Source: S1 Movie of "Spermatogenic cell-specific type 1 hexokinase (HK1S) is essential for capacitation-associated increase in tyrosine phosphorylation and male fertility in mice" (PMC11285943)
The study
Hexokinase catalyses the first step of glycolysis, and HK1S is the form of type 1 hexokinase made in spermatogenic cells. The authors made Hk1s knockout mice (C57BL/6) with CRISPR/Cas9 and tested what HK1S does in sperm and in male reproduction.

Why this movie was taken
It is part of the examination of sperm motility. It shows live sperm from the cauda epididymis of Hk1s+/− (heterozygous) males, the control genotype, after 10 min in TYH medium at 37°C, which the authors call the non-capacitated condition. Companion movies show Hk1s−/− sperm at 10 min and both genotypes at 2 h (capacitated condition). Single panel, greyscale, Hoffman modulation contrast (Olympus IX71); no fluorescent marker. The paper calls these real-time videos; original magnification ×200. No clock or scale bar is visible in the first and last frames, and the movie's frame interval is not stated.

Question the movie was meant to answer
How do sperm from Hk1s+/− males move after 10 min in TYH, as the reference for comparison with Hk1s−/− sperm?

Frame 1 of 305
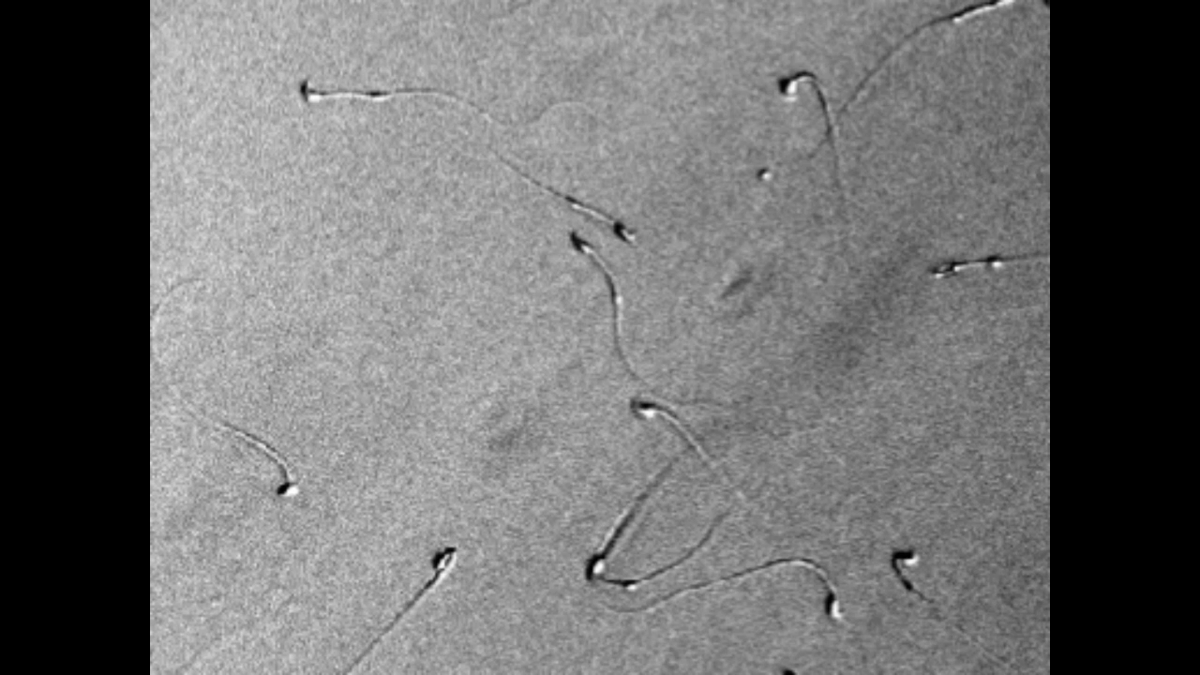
These are mature mouse sperm from the cauda epididymis, each a self-powered cell with a hooked head, a mitochondria-packed midpiece and a long, tapering principal piece. Dynein motors slide the axoneme's microtubules past one another, and regulated sliding becomes bending waves that push the cell forward. Dynein burns ATP along the whole flagellum. In mouse sperm, earlier work shows that glycolytic enzymes bound to the fibrous sheath of the principal piece supply much of it, far from the mitochondria. Hexokinase starts that pathway by phosphorylating glucose, which TYH provides. These Hk1s+/− cells keep one intact allele, so they set the reference beat against which loss of HK1S can be judged.

About a dozen sperm lie dispersed rather than clumped, with heads pointing in many directions, so they share no common heading. Most flagella hold shallow, smooth curves, while a few bend sharply near the head, as would fit different phases of a beat, though one frame cannot separate beating from a fixed bend. Several carry a small swelling roughly where midpiece meets principal piece, probably a retained cytoplasmic droplet, common in cauda sperm. After only 10 min, capacitation should be barely under way, so I expect mostly low-amplitude, symmetrical beating rather than hyperactivation.

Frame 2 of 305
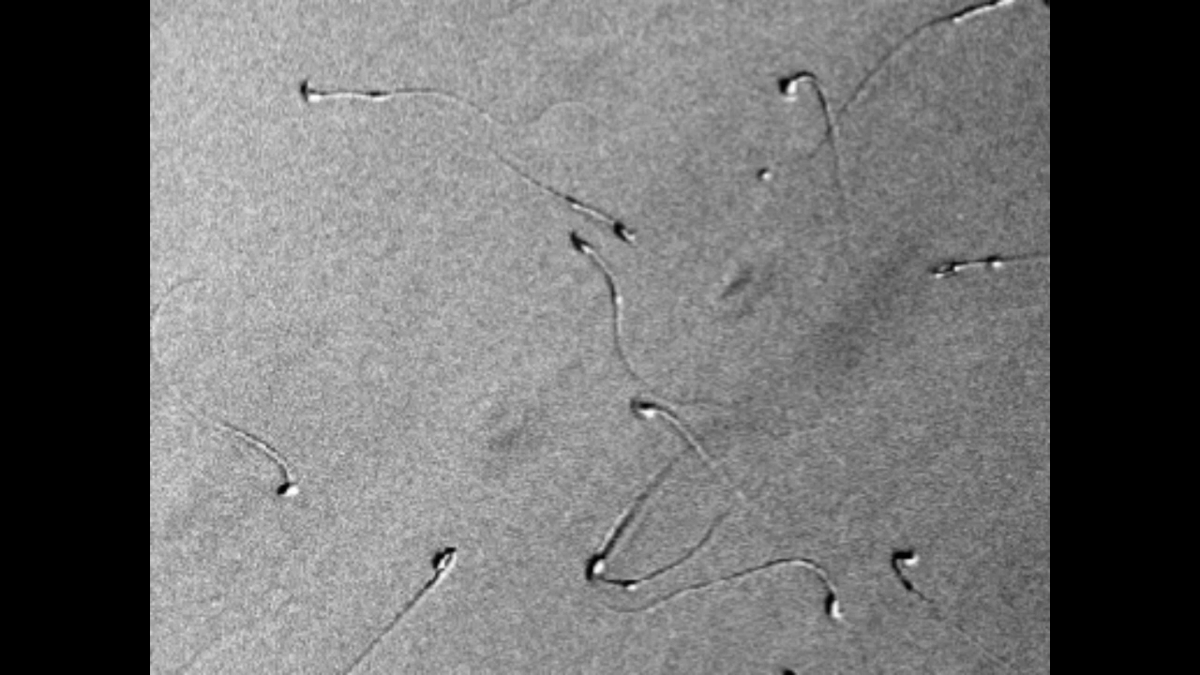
No sperm visibly moved or changed its bend over this step. Every head, midpiece and visible stretch of principal piece keeps its position and curve, including the cells bent sharply at the neck.

This is not yet evidence that the axonemes are idle. In other work, freshly released mouse sperm beat several times a second, so at ordinary video rate a beating flagellum should shift noticeably from one frame to the next. For all the cells to hold still together, they would either all have to be quiescent, which is unlikely for control cauda sperm in warm, glucose-containing medium, or the two frames record almost the same instant, probably because a frame was repeated. With the frame interval unstated, this pair cannot separate those readings, or tell an actively beating flagellum from a fixed bend.

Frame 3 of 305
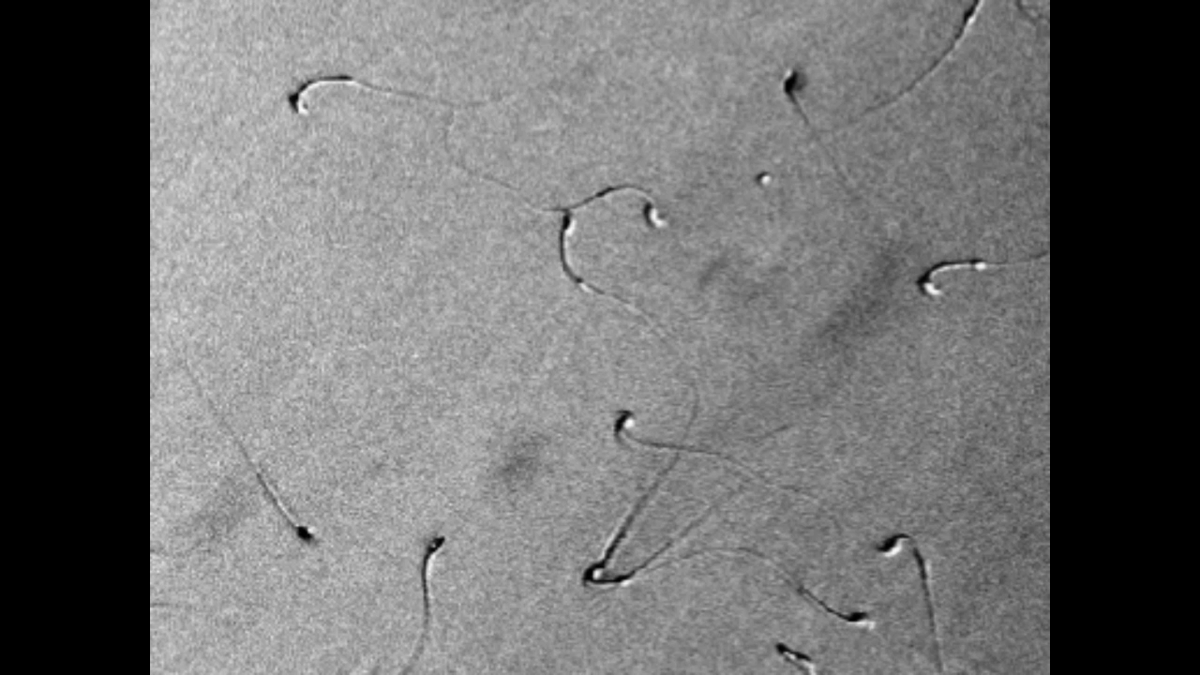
Most of these control sperm are beating: dynein-driven sliding has re-bent nearly every flagellum, and each cell has its own phase. The sperm near the centre and its neighbour below have reversed the curve of their midpieces, while the cell sharply bent near its head at upper right has straightened. Straight midpieces at upper left and far right have become hooks. These bends were therefore phases of a beat rather than fixed deformities, which makes a repeated frame the likeliest explanation of the earlier stillness.

Most heads shift only modestly while swinging, and one cell advances in from the lower edge. A small round particle barely moves, so bulk flow cannot explain this. The V-shaped sperm at lower centre keeps its place and fold, probably because it is stuck or hairpin-bent, though overlapping cells are possible.

Reversal in both directions fits an ordinary oscillating beat, but two positions cannot give its frequency or symmetry, or rule out missed cycles.

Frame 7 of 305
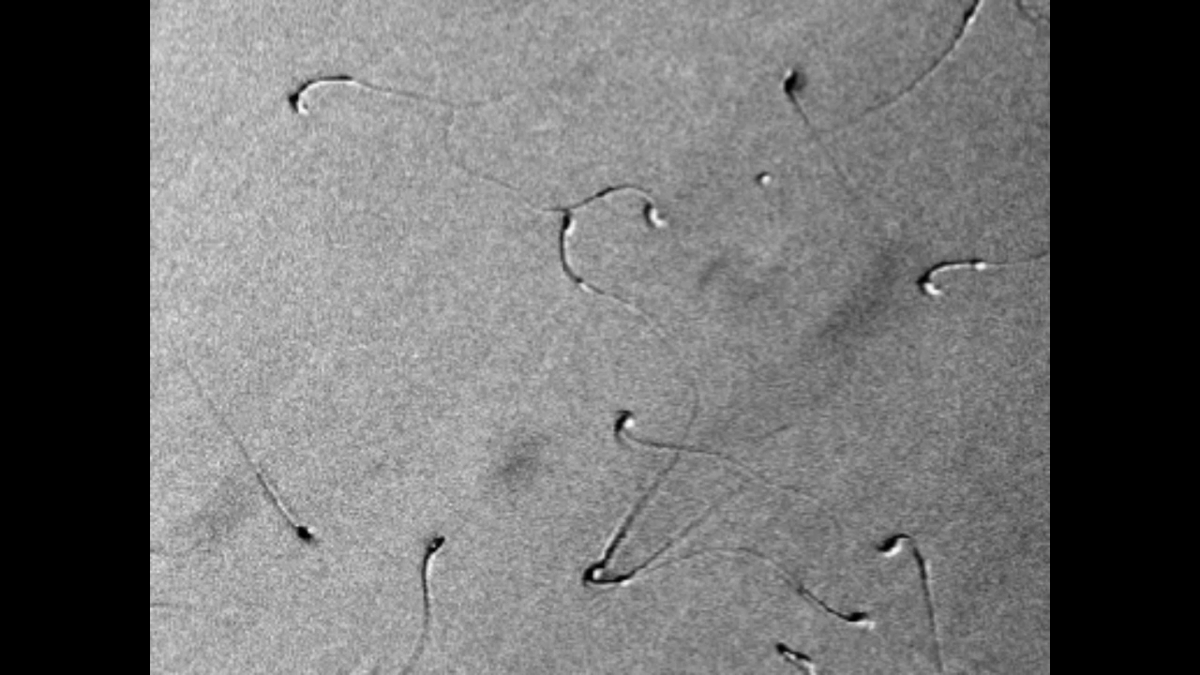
No sperm changed its beat phase over these four steps. The hooked midpieces, the two opposed curves near the centre and even the thin ends of the principal pieces hold exactly the shapes they had just taken up.

A real pause is very unlikely. These cells were caught at different phases, and each axoneme oscillates on its own with its own ATP supply, so nothing would stop them all at once with their bends still in place. The sperm coming in from the lower edge has also made no progress. The likeliest explanation is that one recorded image is repeated over several frames, which strengthens the same reading of the first pair.

The stillness therefore says nothing about dynein activity or glycolysis in these control cells. It also means the re-bending seen earlier may span several frames of real time, probably enough for part of a beat or more, so beat frequency cannot be read by counting frames.

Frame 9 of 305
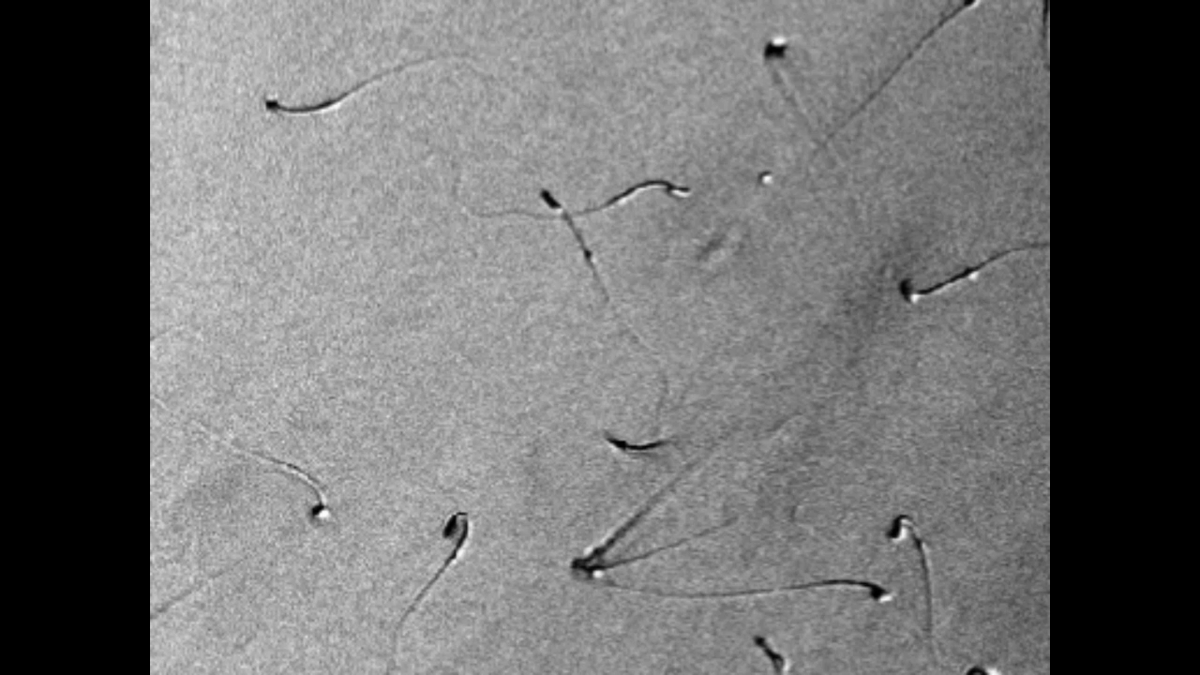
The control sperm are beating again, and several now make headway as well as swing. In the upper-left cell, the midpiece has gone from a tight hook to a shallow curve the opposite way, while the far-right hook has opened almost straight. Near the centre, one strongly curved midpiece has straightened, while its right-facing neighbour keeps a shallower arch. Meanwhile the lower-left cell has folded sharply behind its head, so dynein-driven bending still has an independent phase in each cell.

Many heads have shifted about one head length or more, mostly head-first, while the small round particle has hardly moved. This points to propulsion rather than drift, although part of each shift is head swing. Some heads now look broader or narrower, probably because the cells roll.

The lower-right hooked cell keeps its bend as its head shifts, perhaps by phase coincidence or a persistent bend. The V-shaped cell keeps its fold but pivots slightly, so it is not wholly immobile. Large proximal bends alone do not show hyperactivation.

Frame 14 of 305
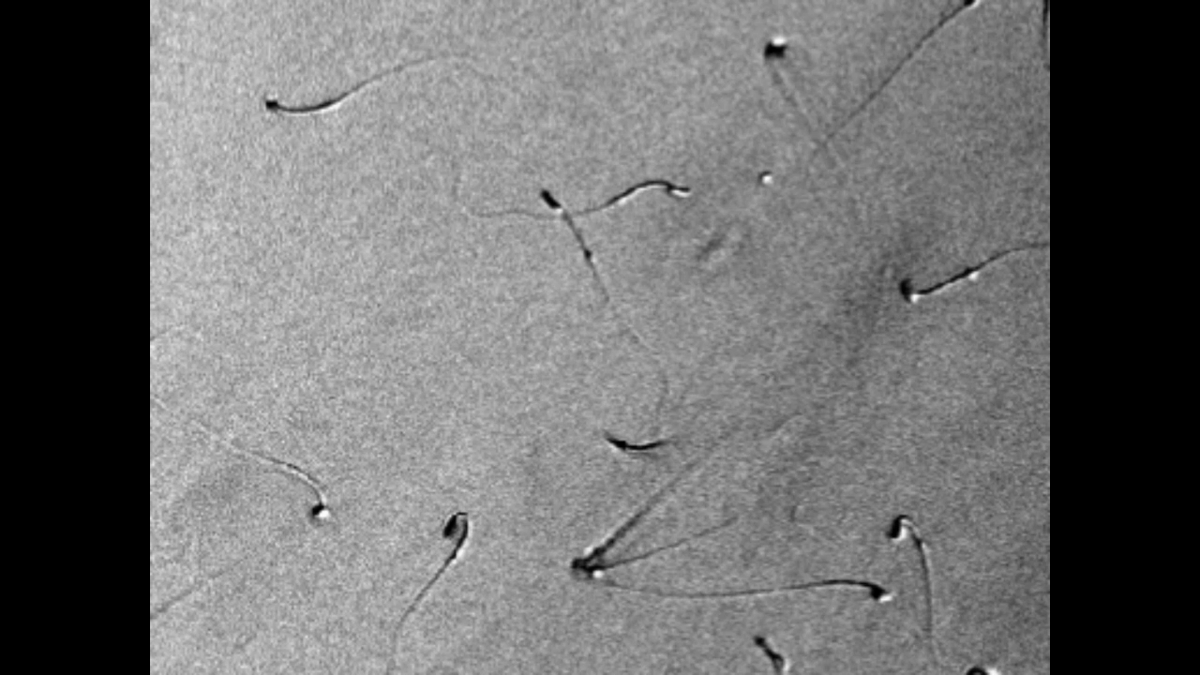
No sperm advanced or changed its beat phase over these five steps. Each flagellum holds the bend it had just reached, from the tight fold behind the lower-left cell's head to the faint distal principal pieces, and the heads that had just been moving forward have stopped exactly where they were. Independently beating cells would not all halt mid-stroke, so this is almost certainly another repeated image rather than a pause in dynein activity or a shortfall of ATP.

The sequence of holds broken by abrupt re-bending suggests the movie samples these control cells only intermittently. In other work, mouse sperm beat several times a second, so a flagellum could pass through much of a cycle, or more than one, between distinct images. Net head displacement across many images should therefore be a safer guide to motility here than beat frequency, and the lower-right cell's persistent hook remains unresolved.

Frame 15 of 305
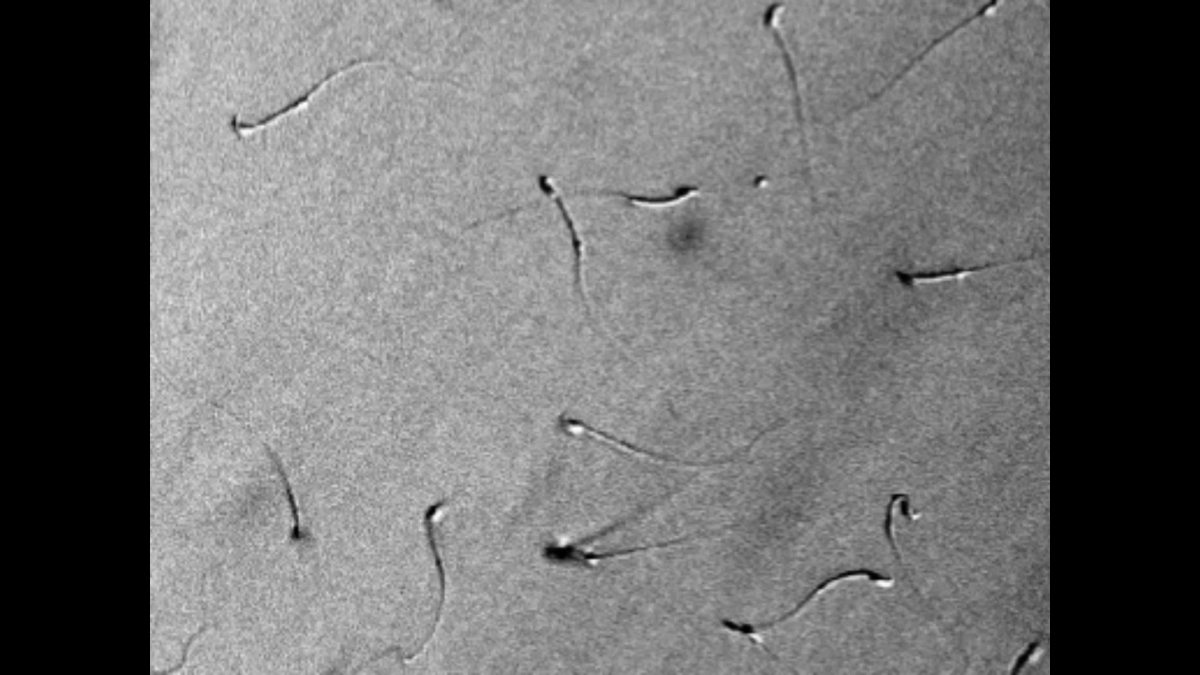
The control sperm are swimming forward again, each under its own flagellar drive. The upper-left cell and the lower of the two central cells advance head-first by at least a head length, while right-facing cells shift a smaller distance the other way; the small particle shifts only slightly. Directed propulsion therefore explains most of the displacement, with at most a little drift.

The lower-left cell has opened its tight neck fold into a smooth curve, and the cell near the particle has reversed its midpiece arch, so strong proximal bends are passing beat phases. The lower-right hook is not fixed in this view either: its head now lies on the opposite side of the shaft, through either bend reversal or rolling.

The V-shaped object's apex has moved. A second bright body on its lower arm, which was already there at the start, now lies close beside the apex. It could be a second head, making this two touching or overlapping sperm, or a droplet on one flagellum. One image cannot decide, but a single stuck, hairpin-bent cell is no longer the only reading.

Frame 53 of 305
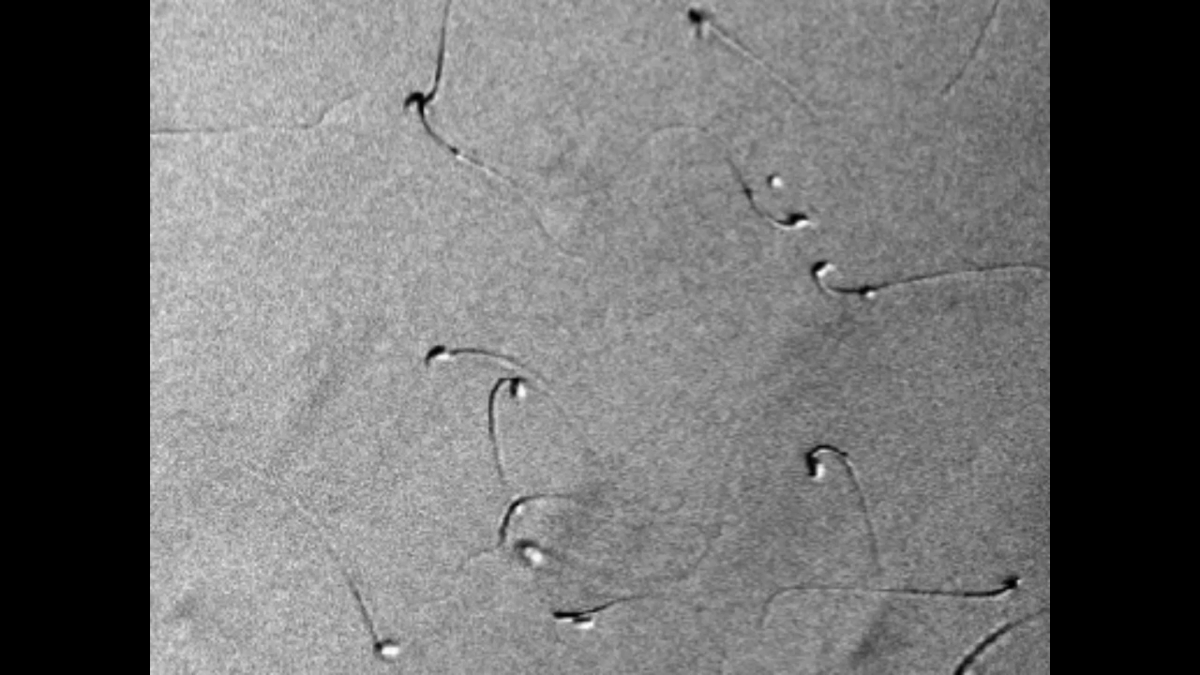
The control sperm are now clearly progressive: flagellar beating has carried most of them several head lengths along individual headings. The upper-left cell has swum out, leaving only its tail in view, and cells on opposite headings have advanced to the left and right along the bottom, while the small particle shifts by only about half a head length. This sustained travel means dynein is well supplied with ATP, but the movie cannot tell glycolytic from mitochondrial supply.

The lower-right cell hooks to alternating sides as it advances, so its hook is not a fixed deformity. Between hooks its head end looks short and narrow. In other work many mouse sperm roll in step with the beat, which shows an asymmetric bend first on one side and then on the other (PMC4354980). The alternation may therefore be bend reversal, rolling or both, and does not by itself exclude hyperactivation. The topmost cell swings widely with little net gain.

A newcomer from above now meets the upper central cell head to head, either touching or crossing at another depth.

The V-shaped object shifts only about a head length while changing its arch. Its second bright body sits roughly a midpiece length from the head, where other cells carry droplets, so a droplet is likelier than a second head.

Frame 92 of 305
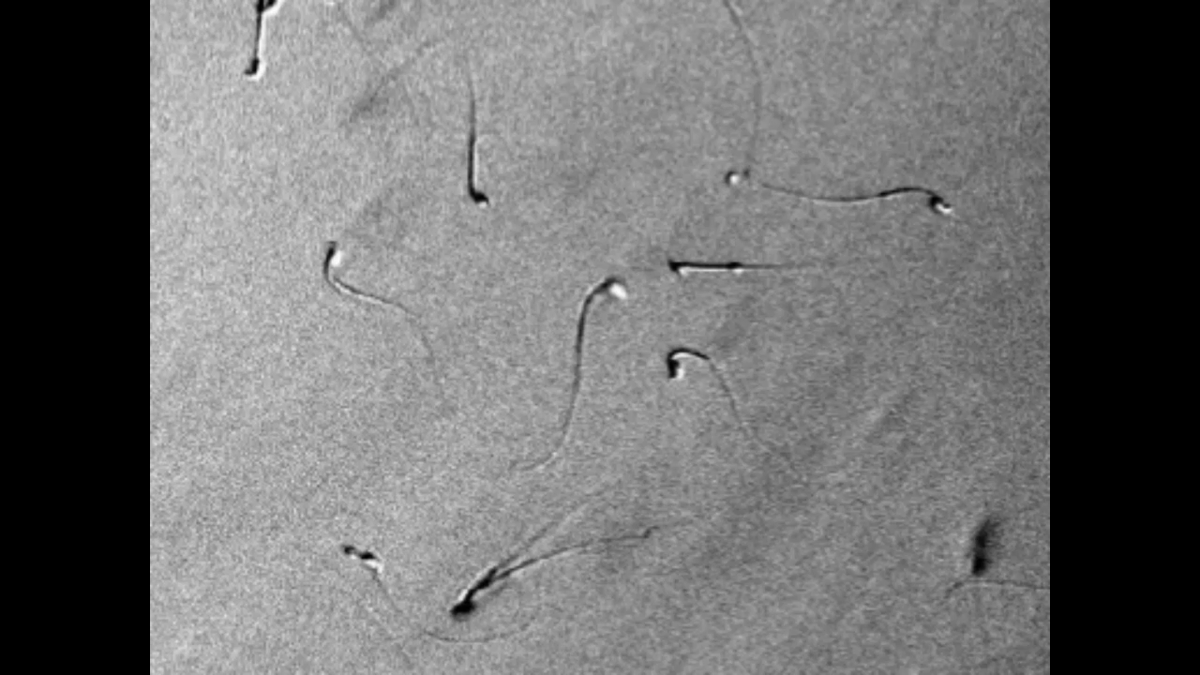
The control sperm keep swimming progressively, and encounters do not hold them up. The two that met head to head have passed: one left toward the upper left, the other continued downward. They therefore crossed or touched only briefly. The pair facing each other near the round particle also slid by, and the cell below swam past the V-shaped object without sticking.

The particle has moved more than a head length leftward. A neighbour's beating flagellum passes close beside it, so either that stroke or a slow flow could have carried it, yet cells advance several head lengths rightward the other way. The central cell swings its midpiece from one side to the other while gaining ground. That alternation could be bend reversal or rolling, so it confirms an active beat but not its symmetry.

The V-shaped object now closes its arms and shows two long flagella converging on one head region, with no head at either far end. That argues against a bent single cell; two sperm stuck at their heads is likelier, though a two-tailed cell is possible. Their opposed thrusts would explain the poor progress.

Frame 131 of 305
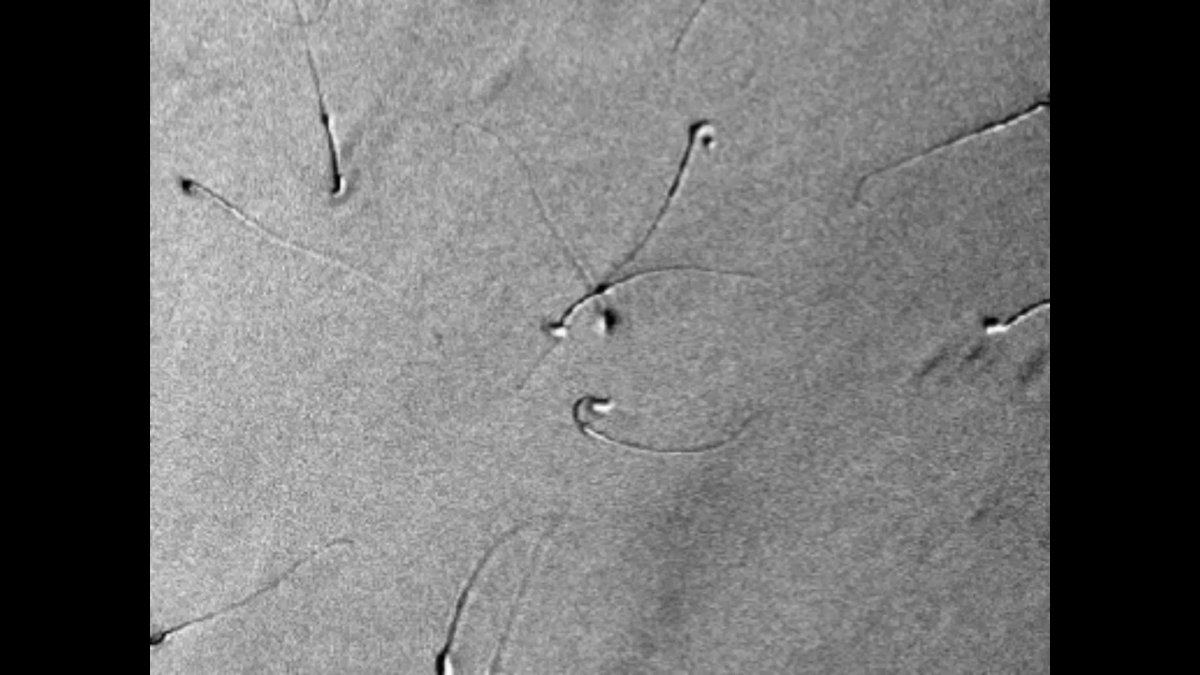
The control sperm keep making steady headway on independent courses, and crossing one another still does not stop them. The S-shaped cell near the centre meets a left-facing neighbour, slides across it and swims on to the upper right; the neighbour continues left. A third sperm, coming down from the upper left, then passes beneath or above that neighbour, so three flagella now cross at nearly one point while each cell keeps its own bend. They probably overlap in depth rather than adhere.

The round particle first jumps about two head lengths in one step while flagellar tips lie beside it, probably flicked by a beat, since other cells show no common shift. It then stays almost still until the upward-swimming cell reaches it, so most of this travel is self-propelled.

The cell below the crossing hooks its midpiece first one way, then the other, ending curled almost back on itself but still gaining ground. Such deep, alternating proximal bends leave open whether this cell bends to both sides or rolls an asymmetric bend into view.

The V-shaped object slides downward as its arms spread; with its junction at the field edge, whether its two members have separated is unknown.

